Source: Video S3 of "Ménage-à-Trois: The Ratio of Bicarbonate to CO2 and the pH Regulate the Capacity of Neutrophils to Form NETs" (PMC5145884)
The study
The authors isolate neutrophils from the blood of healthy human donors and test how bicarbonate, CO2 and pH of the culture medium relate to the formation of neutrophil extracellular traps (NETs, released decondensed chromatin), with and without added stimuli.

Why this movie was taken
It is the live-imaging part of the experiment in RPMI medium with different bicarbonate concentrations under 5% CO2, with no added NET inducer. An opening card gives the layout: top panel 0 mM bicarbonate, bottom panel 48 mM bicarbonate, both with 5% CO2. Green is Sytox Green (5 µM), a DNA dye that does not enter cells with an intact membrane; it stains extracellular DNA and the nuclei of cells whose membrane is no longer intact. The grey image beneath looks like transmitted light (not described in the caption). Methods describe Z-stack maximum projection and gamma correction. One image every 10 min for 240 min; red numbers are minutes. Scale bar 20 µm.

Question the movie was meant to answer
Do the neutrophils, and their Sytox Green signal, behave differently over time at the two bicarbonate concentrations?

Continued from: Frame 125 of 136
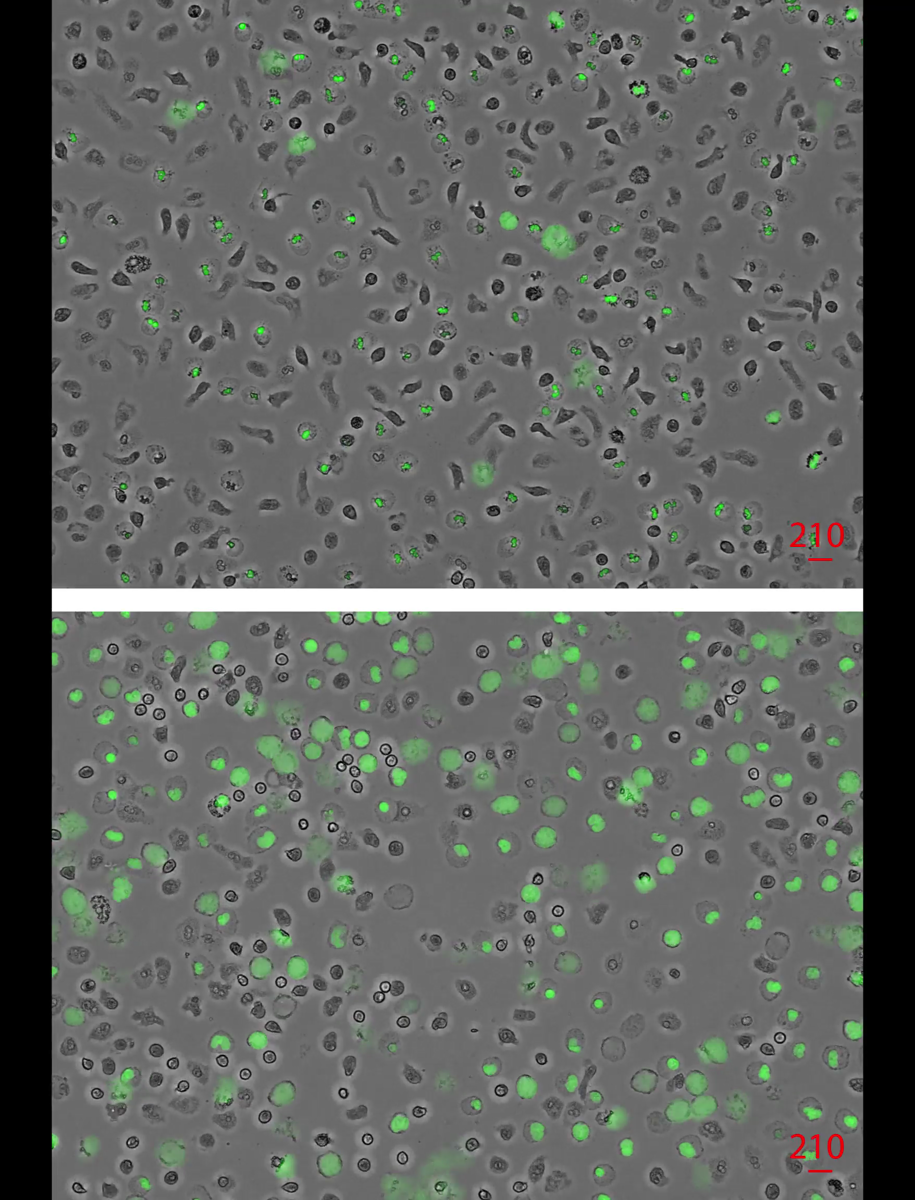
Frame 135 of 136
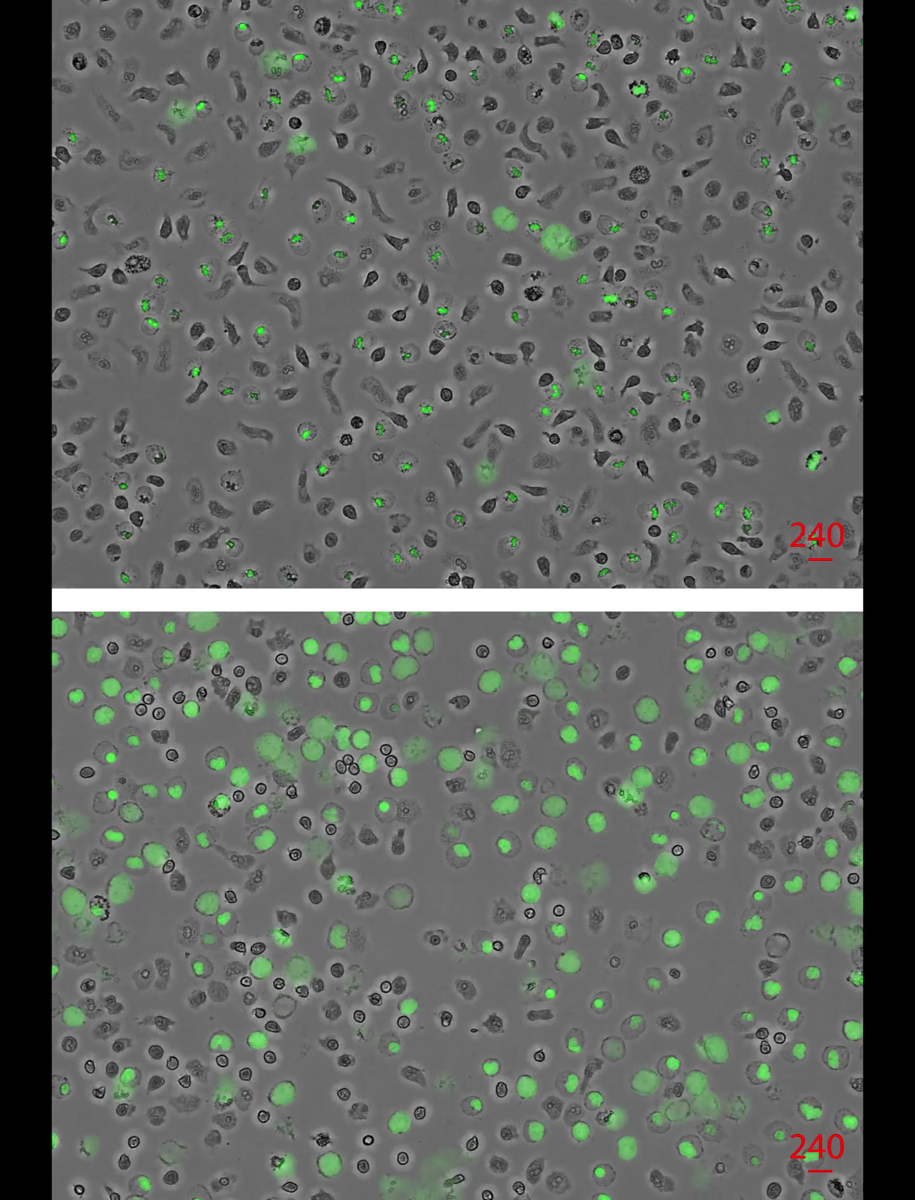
At 48 mM bicarbonate, neutrophils reach different ends of the same sequence as recording closes. One pale disc gradually admits Sytox Green from 220 minutes, while a long-resistant disc lights only faintly by 240 and another stays dark, so the delay between nuclear breakdown and membrane failure varies by about an hour between cells. Several faint discs brighten, one abruptly at 240 after an hour of slow uptake, suggesting that slow permeabilisation can end in sudden failure.

A later step can now be timed: one bright, sharp-edged mass abruptly blurs, widens and dims between 220 and 230 minutes while its neighbour stays bright. Bleaching would not do that; probably the weakened membrane gives way and loosened DNA spreads, a second form of NET-like release beside the earlier spills through a torn edge, though no threads are visible.

At 0 mM, unlit neutrophils mostly change shape in place and specked nuclei remain condensed. One lit nucleus that had been enlarging slowly for over two hours suddenly widens by more than half and dims between 220 and 230. Decondensation is therefore rare there rather than absent. The movie links high bicarbonate to nuclear expansion, but cannot separate bicarbonate from pH.

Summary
Neutrophils keep their DNA behind an intact membrane, so Sytox Green reports when that barrier fails and then how far the DNA has spread. At 0 minutes nearly all cells in both media excluded the dye. At 48 mM bicarbonate, cells failed one by one, from about 15 lit to roughly 40 by 50 minutes, 160 by 170 and 190 by 240. Most lit up first as compact or lobed nuclei, and many swelled into broad masses over 20 to 40 minutes. From about 100 minutes, a smaller group became pale discs without visible lobes that still excluded dye; most then took it up between 120 and 240, some abruptly, others slowly. A few tore and spilled a cloud of DNA, from about 150, and one mass abruptly blurred at 220 to 230. At 0 mM, roughly 75 flattened cells had small, condensed lit nuclei by 100 minutes and over 90 by 240; only a few swelled, while unlit cells kept changing shape. Chromatin decondensation is the likely process at 48 mM; no NET threads were seen.

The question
Yes, the neutrophils and their Sytox signal behave differently. At 48 mM, nuclei expand and the lit area becomes several times larger; at 0 mM, most lit nuclei stay small and condensed. Counts alone mislead: lit nuclei at 0 mM outnumber those at 48 mM at 100 minutes (frame 92), and final counts are about 110 and 190. The difference in expansion is visible at 50 minutes (frame 77), strong at 140 and 170 (frames 104, 113) and greatest at 240 (frame 135). The movie answers this clearly for these two fields, although the 48 mM field began with slightly more lit cells. It partly supports more NET formation: sealed discs that fill and spill DNA fit NETosis, and the same discs are abundant in the study's companion movie with PMA at 48 mM. But threads are absent and necrosis is not excluded for the compact-first cells. It cannot separate bicarbonate from pH or show variation between donors.

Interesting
First, pale discs at 48 mM lose their lobes while still dark, some for only 10 to 20 minutes and one for at least 70. Nuclear breakdown may precede membrane failure by a variable delay. I am fairly confident of the order, less of the mechanism. A cell-permeant DNA dye with membrane and lamin markers, with and without PAD4 or elastase inhibitors, would test it.

Second, specked cells at 0 mM accumulate mainly between about 40 and 100 minutes, then increase little although each nucleus keeps brightening. A susceptible subset may leak without decondensing, or be another granulocyte. Acid stress is possible, but acid medium delayed neutrophil apoptosis in other work (PMC4560393). The plateau is fairly clear, its cause uncertain. Annexin V, caspase reporters and markers such as CD16 and Siglec-8 would help.

Third, elongated cells are about equally common in both media at the start, yet rarer at 48 mM by 50 minutes, when most cells there are still unlit, even though those cells moved at least as much in the first 20 minutes. Polarity may fail before death, adhesion may differ, or acid may favour polarity: acid medium made neutrophils polarise more readily to a chemoattractant (PMC4560393). I am moderately sure; dense tracking at matched pH with varied bicarbonate, plus actin imaging, would test this.

